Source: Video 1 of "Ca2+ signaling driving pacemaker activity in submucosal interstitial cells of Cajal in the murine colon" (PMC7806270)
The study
The authors image calcium in interstitial cells of Cajal along the submucosal border (ICC-SM) of the mouse proximal colon, and test which calcium entry and release routes shape it. ICC-SM form a branching network next to the circular smooth muscle.

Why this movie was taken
It records two cell types at once in colonic muscle with the submucosa left attached, from Kit-iCre-GCaMP6f/Acta2-RCaMP1.07 mice. No drug is mentioned for this movie. Left panel: GCaMP6f in ICC-SM (blue to green display). Right panel: RCaMP1.07 in smooth muscle cells, SMCs (dark red to yellow display). Both are calcium sensors, brighter when calcium rises. The box below plots the signals as the movie plays: green trace ICC-SM, red trace SMCs. Spinning-disk confocal, ×20 objective according to the caption. The printed clock runs from 0.00 to 12.09 s, about 32 ms per frame if frames are evenly spaced. The scale bar is labelled 20 µm in the frames (the caption says 25 µm). The muscle can move during recording.

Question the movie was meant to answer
How does calcium change over time in each of the two cell types, and how, if at all, are the two signals related?

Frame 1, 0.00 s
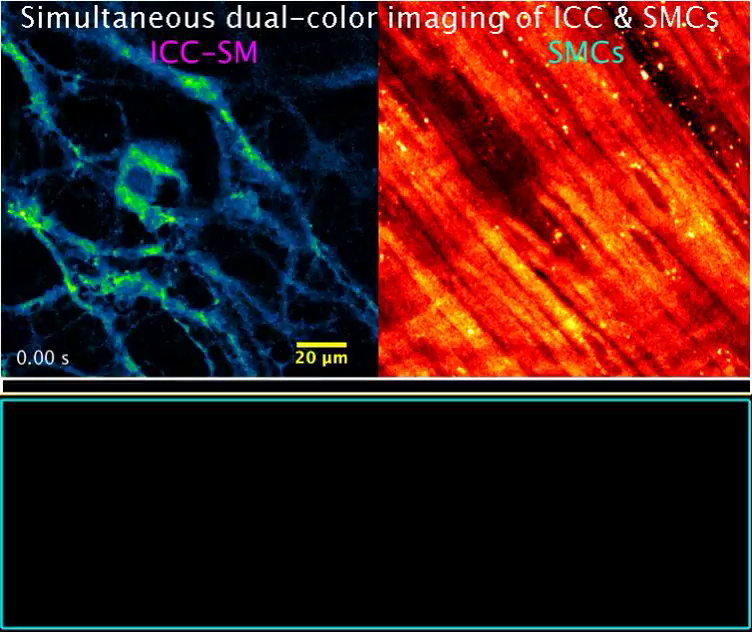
Two electrically linked cell types share this piece of colon wall. ICC-SM form a branching pacemaker network on the submucosal face of the circular muscle, and the smooth muscle cells (SMCs) lie in parallel bundles beneath. In other work on gut muscle, calcium rises in ICC open Ano1 chloride channels (PMC6416298). The resulting depolarization spreads through gap junctions into SMCs, where L-type calcium channels admit the calcium that drives contraction. In ICC-SM the calcium is thought to come from voltage-gated entry amplified by release from the endoplasmic reticulum. Recording both sensors together tests whether SMC calcium follows ICC-SM calcium, and with what delay.

The opening image mainly maps where the sensors are. GCaMP6f is brighter in several short stretches of ICC-SM process than in their neighbours, and one cell body is bright around a dimmer oval, probably its nucleus, from which the sensor may be largely excluded. Thick cytoplasm rich in sensor would look like this, and so would local release or a network-wide rise; averaging or display scaling could also set the brightness. These patches are therefore not evidence that calcium is high now. RCaMP1.07 is broadly bright along the SMCs, which likewise does not show that they are activated. The traces are still empty, so neither cell type's phase, nor any coupling, can be judged yet.

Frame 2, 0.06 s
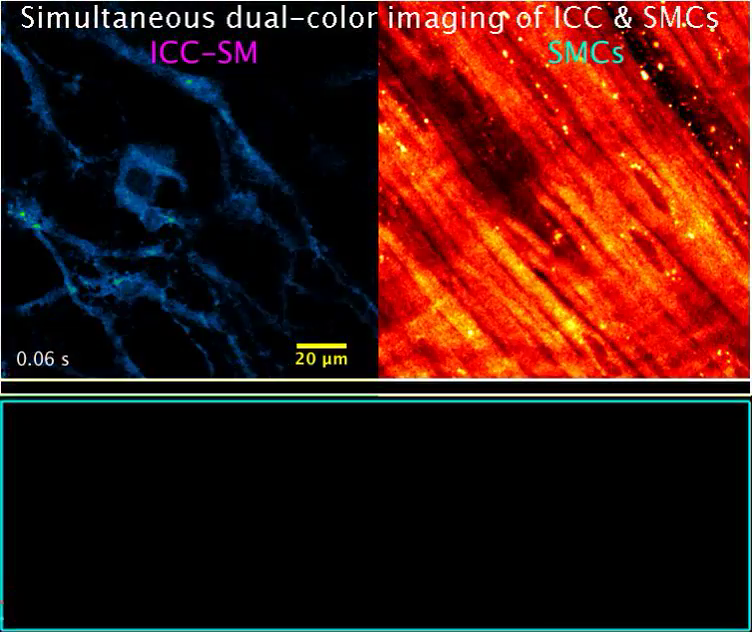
The ICC-SM now look close to rest: GCaMP6f is low along the processes and evenly dim around the probable nucleus of the central cell, with only a few pinpoint spots still bright. I doubt that the network cleared its calcium within 0.06 s. Even if calcium vanished at once, GCaMP6f would lose only about half its signal in that time (half-time about 63 ms at 37 °C, PMC5138832), yet here every process and the nuclear region fall together almost to rest. The opening ICC-SM image is more likely a projection or a differently scaled frame.

The remaining spots, on the upper process, at the left branch point and beside the central cell, may be small release sites or local sensor-rich cytoplasm; whether they flicker will tell. RCaMP1.07 in the SMCs is unchanged, so no muscle response is visible. The traces have barely begun, and coupling still cannot be judged.

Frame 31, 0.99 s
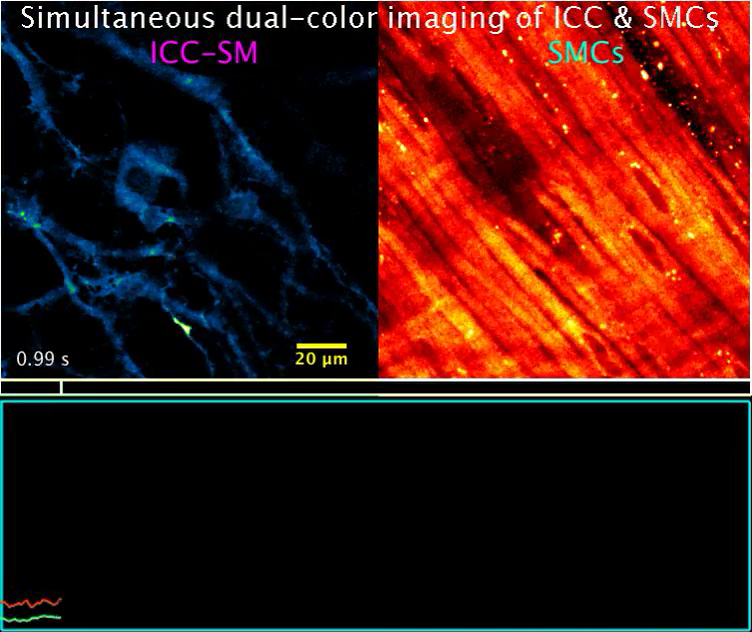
One ICC-SM process has fired a local calcium transient while the rest of the network stays near rest. GCaMP6f first brightens at a small swelling on a thin process below the central cell by 0.84 s. By 0.99 s it is far brighter and fills roughly 10 µm, having extended mainly along the process toward the thicker part of the network. Neighbouring processes keep their shape and brightness, so a focus shift is unlikely. Growth from one point suggests endoplasmic reticulum release recruiting nearby channels, though local calcium entry could have triggered it. A depolarization shared through the network would be expected to raise calcium at many sites together, which has not happened yet.

The pinpoint spots noted earlier barely change over this second, favouring sensor-rich cytoplasm over active release sites. RCaMP1.07 in the SMCs only fluctuates around baseline, and the ICC-SM trace barely lifts: this local event has produced no detectable muscle response so far.

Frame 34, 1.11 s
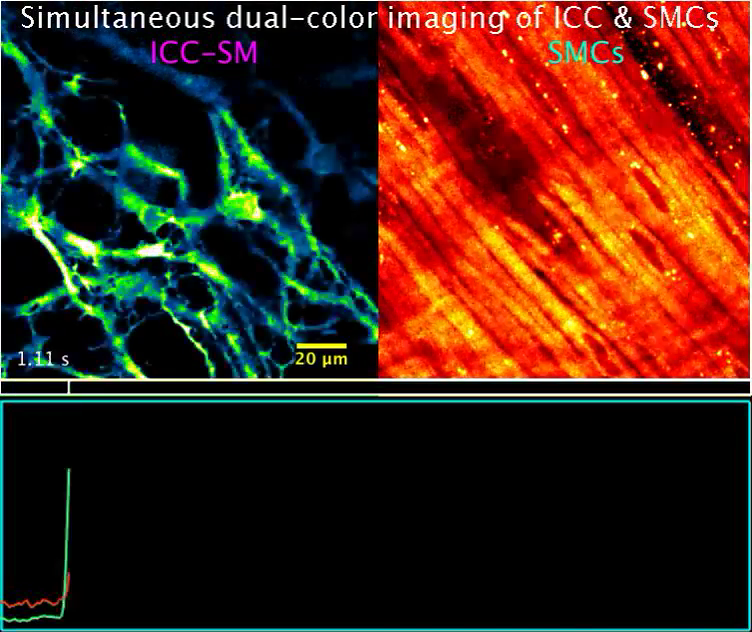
The ICC-SM have switched from a local transient to a near-synchronous network rise, and SMC calcium begins to follow. By 1.05 s GCaMP6f brightens in widely separated processes and a cell body, then intensifies and recruits more branches through 1.11 s. Sites about 100 µm apart rise within roughly 60 ms, too fast for a typical calcium wave creeping through cytoplasm. A shared depolarization probably opened voltage-gated calcium channels across the network, with store release amplifying the entry. The earlier transient may have triggered this, but no front spreads from it, and the drive could have come from outside the field. Recruitment is uneven: the thick upper process stays dim.

The SMC trace stays near baseline at 1.05 s, starts up by 1.08 s and is clearly raised at 1.11 s, about 30–60 ms after the ICC-SM upstroke, while RCaMP1.07 brightens slightly along the bundles. That order fits ICC-SM depolarization reaching muscle through gap junctions, although a common input and different sensor speeds could also contribute.

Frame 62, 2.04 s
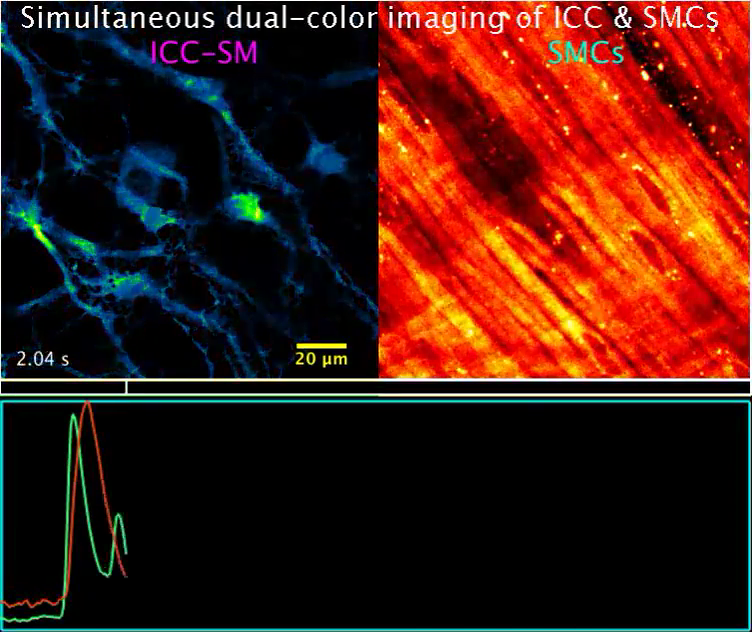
The shared calcium rise has run its course: ICC-SM and SMCs both fired and are recovering, the tissue has moved, and one ICC-SM cell has fired again alone. GCaMP6f climbs across most of the network to about 1.26–1.41 s, while RCaMP1.07 brightens along the whole bundle, peaks near 1.4 s and has lost over four fifths of its rise by 2.04 s. A common depolarization, followed by calcium channel closure and calcium removal, would explain this. From about 1.4 s both cell layers slide together along the muscle axis, by about 0.6 µm at 1.6–1.8 s. This is probably contraction, a quarter of a second or more after the calcium peak. ICC-SM cells differ: the branched cell below the centre peaks near 1.5 s, and the upper cell body responds only faintly.

The cell body at right dims by 1.56 s, then brightens again by 1.86 s as its neighbours keep fading. SMC calcium falls straight through this, so one cell's transient, perhaps store release, is apparently not enough to re-excite the muscle, though muscle refractoriness could contribute.

The ICC-SM trace follows this cell's double peak, so it probably samples that region. Its peak leads the SMC peak by about 0.2 s, whereas GCaMP6f averaged over the wider network peaks only about 0.05 s before the SMCs.

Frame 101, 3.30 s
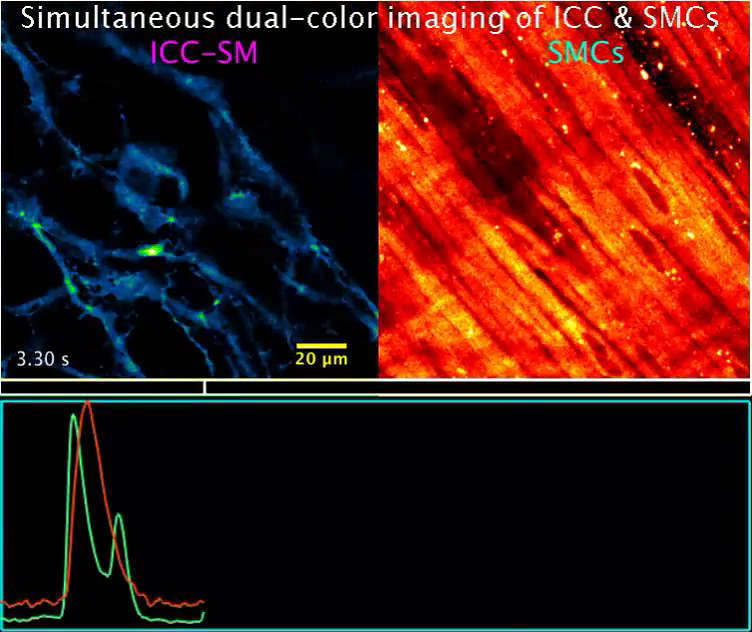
The ICC-SM network has rested and is now starting a second shared calcium rise, about 2.2 s after the first began. The right-hand cell's solo transient has faded by 2.25 s, and GCaMP6f then stays low until at least 3.12 s, with SMC calcium back at baseline from about 2.5 s. This pause probably reflects closed calcium channels, calcium removal and store refilling.

By 3.30 s GCaMP6f has risen at scattered sites: most strongly on the process below the central cell, and also along the left branch, the edge of the right cell body and the far-right process. Onset at separate spots in under 0.2 s again suggests a common depolarization, with release or entry strongest at favoured sites. No lone transient is visible by 3.12 s, weakening the idea that one must trigger each rise. The brightest site was already a faint spot, so some such spots may be active sites rather than only sensor-rich cytoplasm.

RCaMP1.07 has not risen yet, so the ICC-SM lead again.

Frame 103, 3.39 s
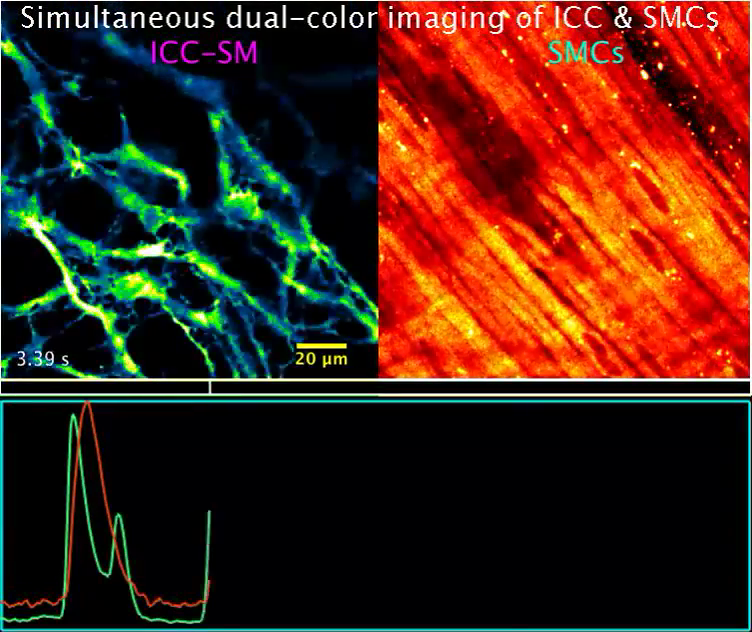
The ICC-SM network is in the steep upstroke of its second shared calcium rise, and the SMCs are beginning to follow. Between 3.30 and 3.36 s, GCaMP6f brightens together in the left branch, the central and right-hand cells and the far-right process, and it strengthens further by 3.39 s. The sites bright at 3.30 s remain among the strongest, but distant branches rise in parallel rather than in sequence outward from them. This again fits a common depolarization opening calcium channels, with store release probably amplifying entry at favoured sites. The thick upper process responds weakly, as at the first onset, and the probable nucleus of the central cell stays dim while its surrounding cytoplasm brightens.

The SMC trace is clearly above baseline at 3.39 s, roughly 60–90 ms after the first ICC-SM rise was seen; RCaMP1.07 brightens only slightly. The repeated order supports ICC-SM driving the muscle, but differing sensor speeds or a common input remain possible.

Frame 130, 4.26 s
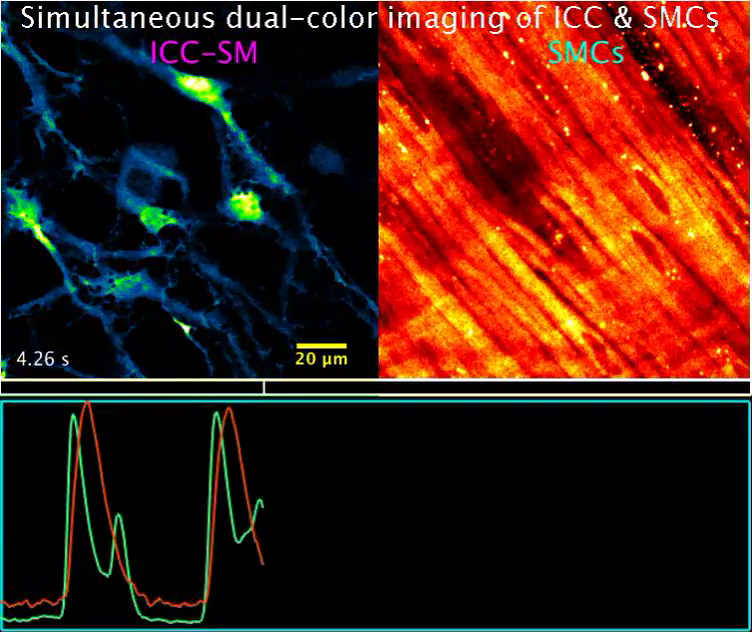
The second shared cycle has peaked and is ending cell by cell, much like the first. GCaMP6f is high across most ICC-SM from 3.51 to 3.69 s, then drains from thin processes before several cell bodies. Processes have more membrane per volume, so channel closure and calcium extrusion probably clear them faster. The upper cell runs late: its lower process brightens first, and its body peaks around 3.9–4.0 s, suggesting slow spread or store release into the body. In the first cycle this body rose only faintly, about a quarter as much, so it was late then too but has fired strongly only now.

The right-hand cell dims by 3.84 s, then fires again, about 0.7 s after its main peak, as in the first cycle. That repeat delay suggests a cell-specific property, perhaps store reloading. The swelling that fired alone near 0.9 s also fires a second time, near 4.15 s, while its process fades.

SMC calcium peaks near 3.7 s, within about 0.05 s of the wider network's peak and 0.15–0.2 s after the ICC-SM trace. It keeps falling through the re-firings, so the muscle again tracks the shared rise, not single-cell transients. The tissue slides again, by about 0.7 µm near 4.0–4.1 s, so probable contraction once more follows the calcium peak.

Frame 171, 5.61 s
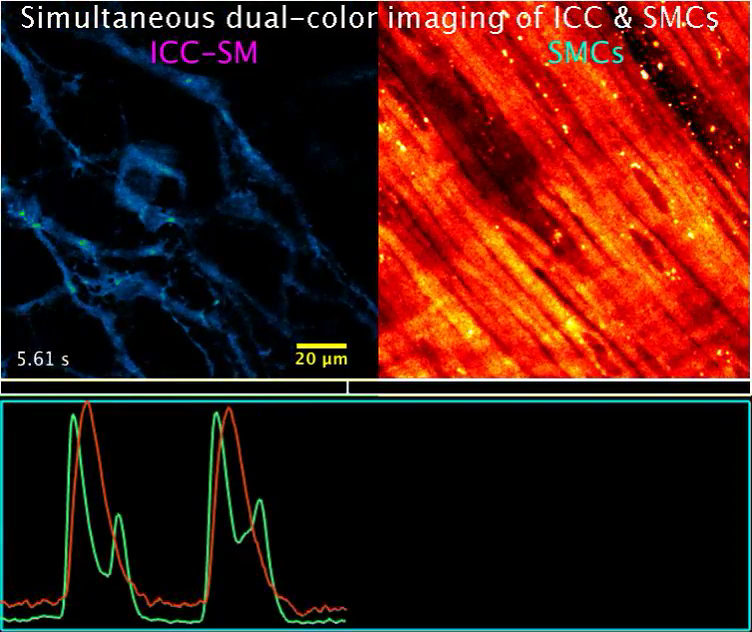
The second shared cycle has ended and both cell types have rested again, with the first faint signs of renewed ICC-SM activity only now. GCaMP6f drains from the lone swelling by about 4.5 s, but the re-fired right-hand cell and the upper cell body, which peaked late, are still raised then and near rest only at about 4.74 s. Late clearing fits a delayed local source such as store release, with a cell body's smaller membrane area per volume possibly slowing removal.

RCaMP1.07 in the SMCs is back near baseline by about 4.8 s, and neither cell type shows a lasting plateau. The tissue has slid back by about 5.1 s, so the probable contraction relaxes after the muscle's calcium falls. The quiet period probably allows channels to recover and stores to refill.

By 5.61 s small spots have brightened on the left branch and a lower thin process, while both traces stay flat. About 2.3 s after the second onset, they may be early release or entry sites for a third cycle, but one frame cannot establish this. The steadier spots near the left cell persist throughout rest, so sensor-rich cytoplasm still explains those better.

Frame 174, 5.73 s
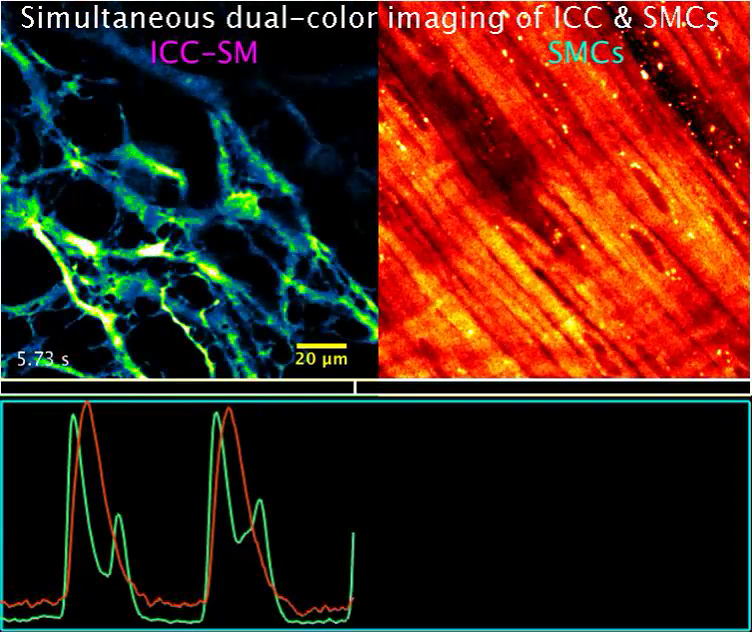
The ICC-SM network has launched its third shared calcium rise, about 2.3–2.4 s after the second, so the pacing is fairly regular. By 5.67 s GCaMP6f is up in the left branch, two swellings below the central cell, a thin lower process, the central cell's upper edge and the far-right process. The right-hand cell body joins by 5.70 s, and more branches by 5.73 s. Such separate sites rising within 60 ms again suggest a shared depolarization opening calcium channels, with store release probably boosting favoured sites.

The spots flagged at 5.61 s lie within early-rising branches, supporting their role as early sites, though locally abundant sensor could also make them detectable first. The thick upper process lags for a third time, probably because of weaker coupling or slower local amplification.

The muscle is just beginning to follow: RCaMP1.07 has lifted by a small but consistent amount along the whole bundle by 5.73 s, when most ICC-SM are already about halfway up. The plotted SMC trace shows only a slight lift, so this early response is easier to see in the tissue as a whole.

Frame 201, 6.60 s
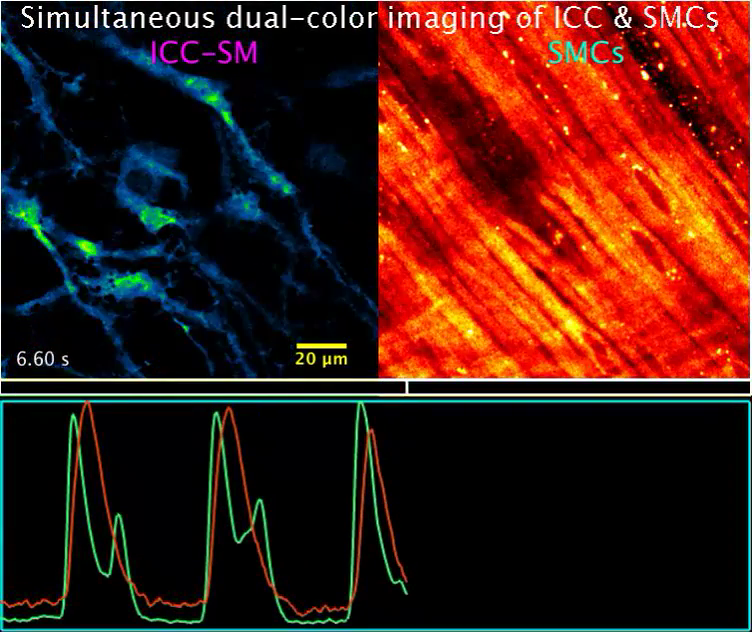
The third shared cycle has peaked and is ending, but this time the right-hand ICC-SM cell has not re-fired strongly. GCaMP6f is high across most of the network at 5.88–6.03 s, then thin processes clear while the left, central and lower cell bodies stay raised. The lower body is brightest around 6.15–6.33 s. The upper cell again runs late, but its body brightens only weakly, so its strong response in the second cycle was exceptional. The right-hand cell just keeps dimming: its trace shows only a small shoulder near 6.5 s, about when a second peak would be expected. So its re-firing is not an obligatory part of each cycle. Store release there may have stayed below the level needed to amplify itself, but this remains a guess.

SMC calcium peaks near 6.0 s, about 0.15 s after the right-hand cell and close to the peak of the wider network. The muscle transient is about 15% lower than before in every part of the bundle and briefer, and the tissue then slides by slightly less, about 0.6 µm. Yet the right-hand cell has its largest first peak so far, while the wider network's rise is only about a tenth smaller. Muscle amplitude therefore does not follow this one cell; partial muscle channel recovery or ICC-SM outside the field could explain the weaker response.

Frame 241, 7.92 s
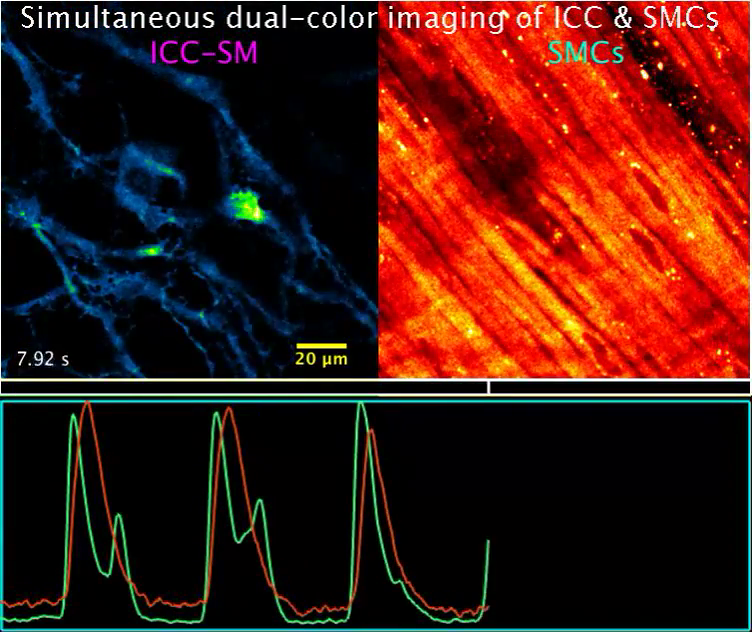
The ICC-SM network has finished its third cycle, rested, and is now entering a fourth, which a single cell began. By 6.84 s GCaMP6f has fallen in nearly all the cell bodies that were still raised, and most of the network then stays low for about a second. The right-hand cell never re-fires strongly, so its small shoulder was the end of that cycle.

From about 7.8 s this right-hand cell brightens alone: it climbs steadily through 7.83–7.89 s while its neighbours remain at rest. Its body leads them by roughly 0.1 s, whereas in the third cycle it joined after other sites. Perhaps skipping its second release left its stores fuller. Only at 7.92 s do the swelling below the central cell, the central cell's upper edge and fainter distant branches start up. A local transient in one cell may thus have helped bring the network to threshold, though it could also be an early responder to the same slow depolarization. The ICC-SM trace samples this cell, so its early steep rise overstates network recruitment.

RCaMP1.07 is only just lifting along the bundles at 7.92 s, at about the same moment as the wider network and clearly after the right-hand cell.

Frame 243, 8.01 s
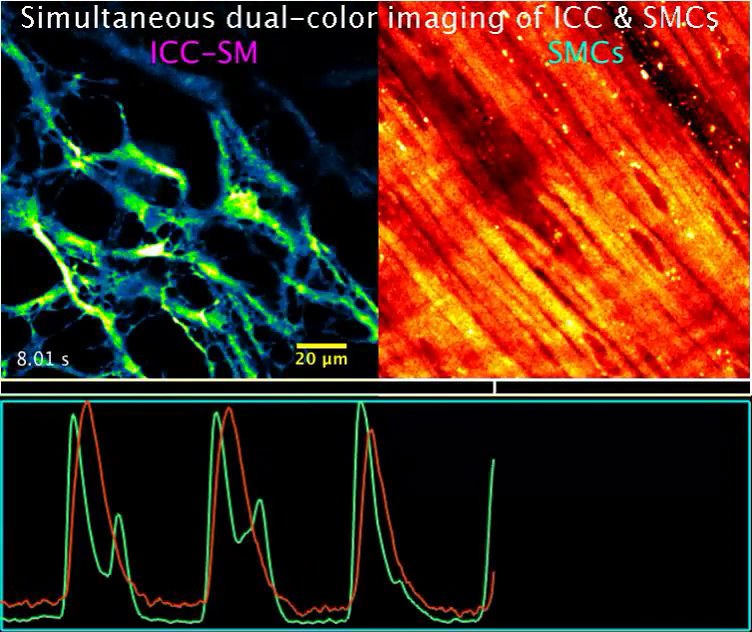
The ICC-SM network is in the steep upstroke of its fourth shared calcium rise, and the SMCs are rising with it. The right-hand cell's body began about 0.1 s ahead of other sites, but by 7.98 s GCaMP6f is up in the left branch, the central cell and the lower and far-right processes too, with no front crossing the gap from that cell. A common depolarization opening calcium channels fits this best. By 8.01 s many fine processes have filled in; their large membrane area per volume would let entry raise calcium quickly. The left branch and the swelling below the central cell now outshine the right-hand cell, so its early start did not make it the strongest responder. The thick upper process lags again.

The SMC signal is clearly up at 7.98 s, at about a fifth of its eventual rise, and at about a third by 8.01 s, so the muscle trails the wider network by only about 0.05 s this time. Most of the muscle's rise therefore comes as the wider network is recruited, well after the right-hand cell's first rise, although RCaMP1.07 kinetics could add delay.

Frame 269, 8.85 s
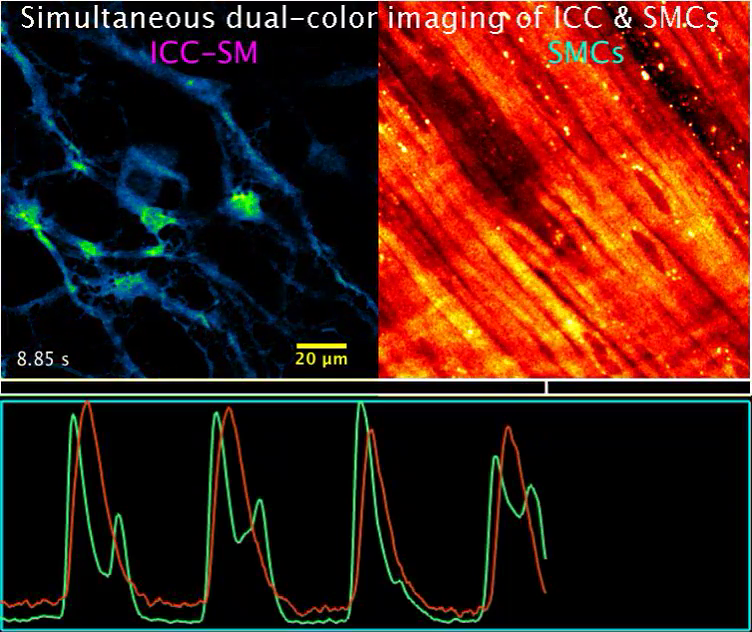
The fourth shared cycle has peaked and is draining, and the right-hand ICC-SM cell has re-fired after skipping this in the third. GCaMP6f is high across the network from 8.13 to 8.31 s, then thin processes clear first. The lower cell body again fills late, peaking around 8.31–8.43 s, which suggests slower local release.

The right-hand cell dims by 8.43 s, then brightens again to about 8.6 s while its neighbours fade. Its first peak is the smallest of the four and its second the largest; the third cycle showed the reverse. Perhaps a smaller first release leaves more store calcium for a second, which weakens my idea that fuller stores boosted this onset. The re-firing delay, about 0.6 s rather than 0.7 s, is not fixed either.

SMC calcium peaks near 8.25 s, at almost the same moment as the wider network and about 0.2 s after the right-hand cell, and falls through the re-firing. Across the bundle its rise is back to roughly the second cycle's size, about 15% above the third, although the right-hand cell's first peak is much smaller. The muscle therefore probably responds to wider network drive, not this cell's calcium amplitude. The tissue then slides by about 0.8 µm, peaking near 8.55 s as SMC calcium falls, the largest movement so far and probably contraction.

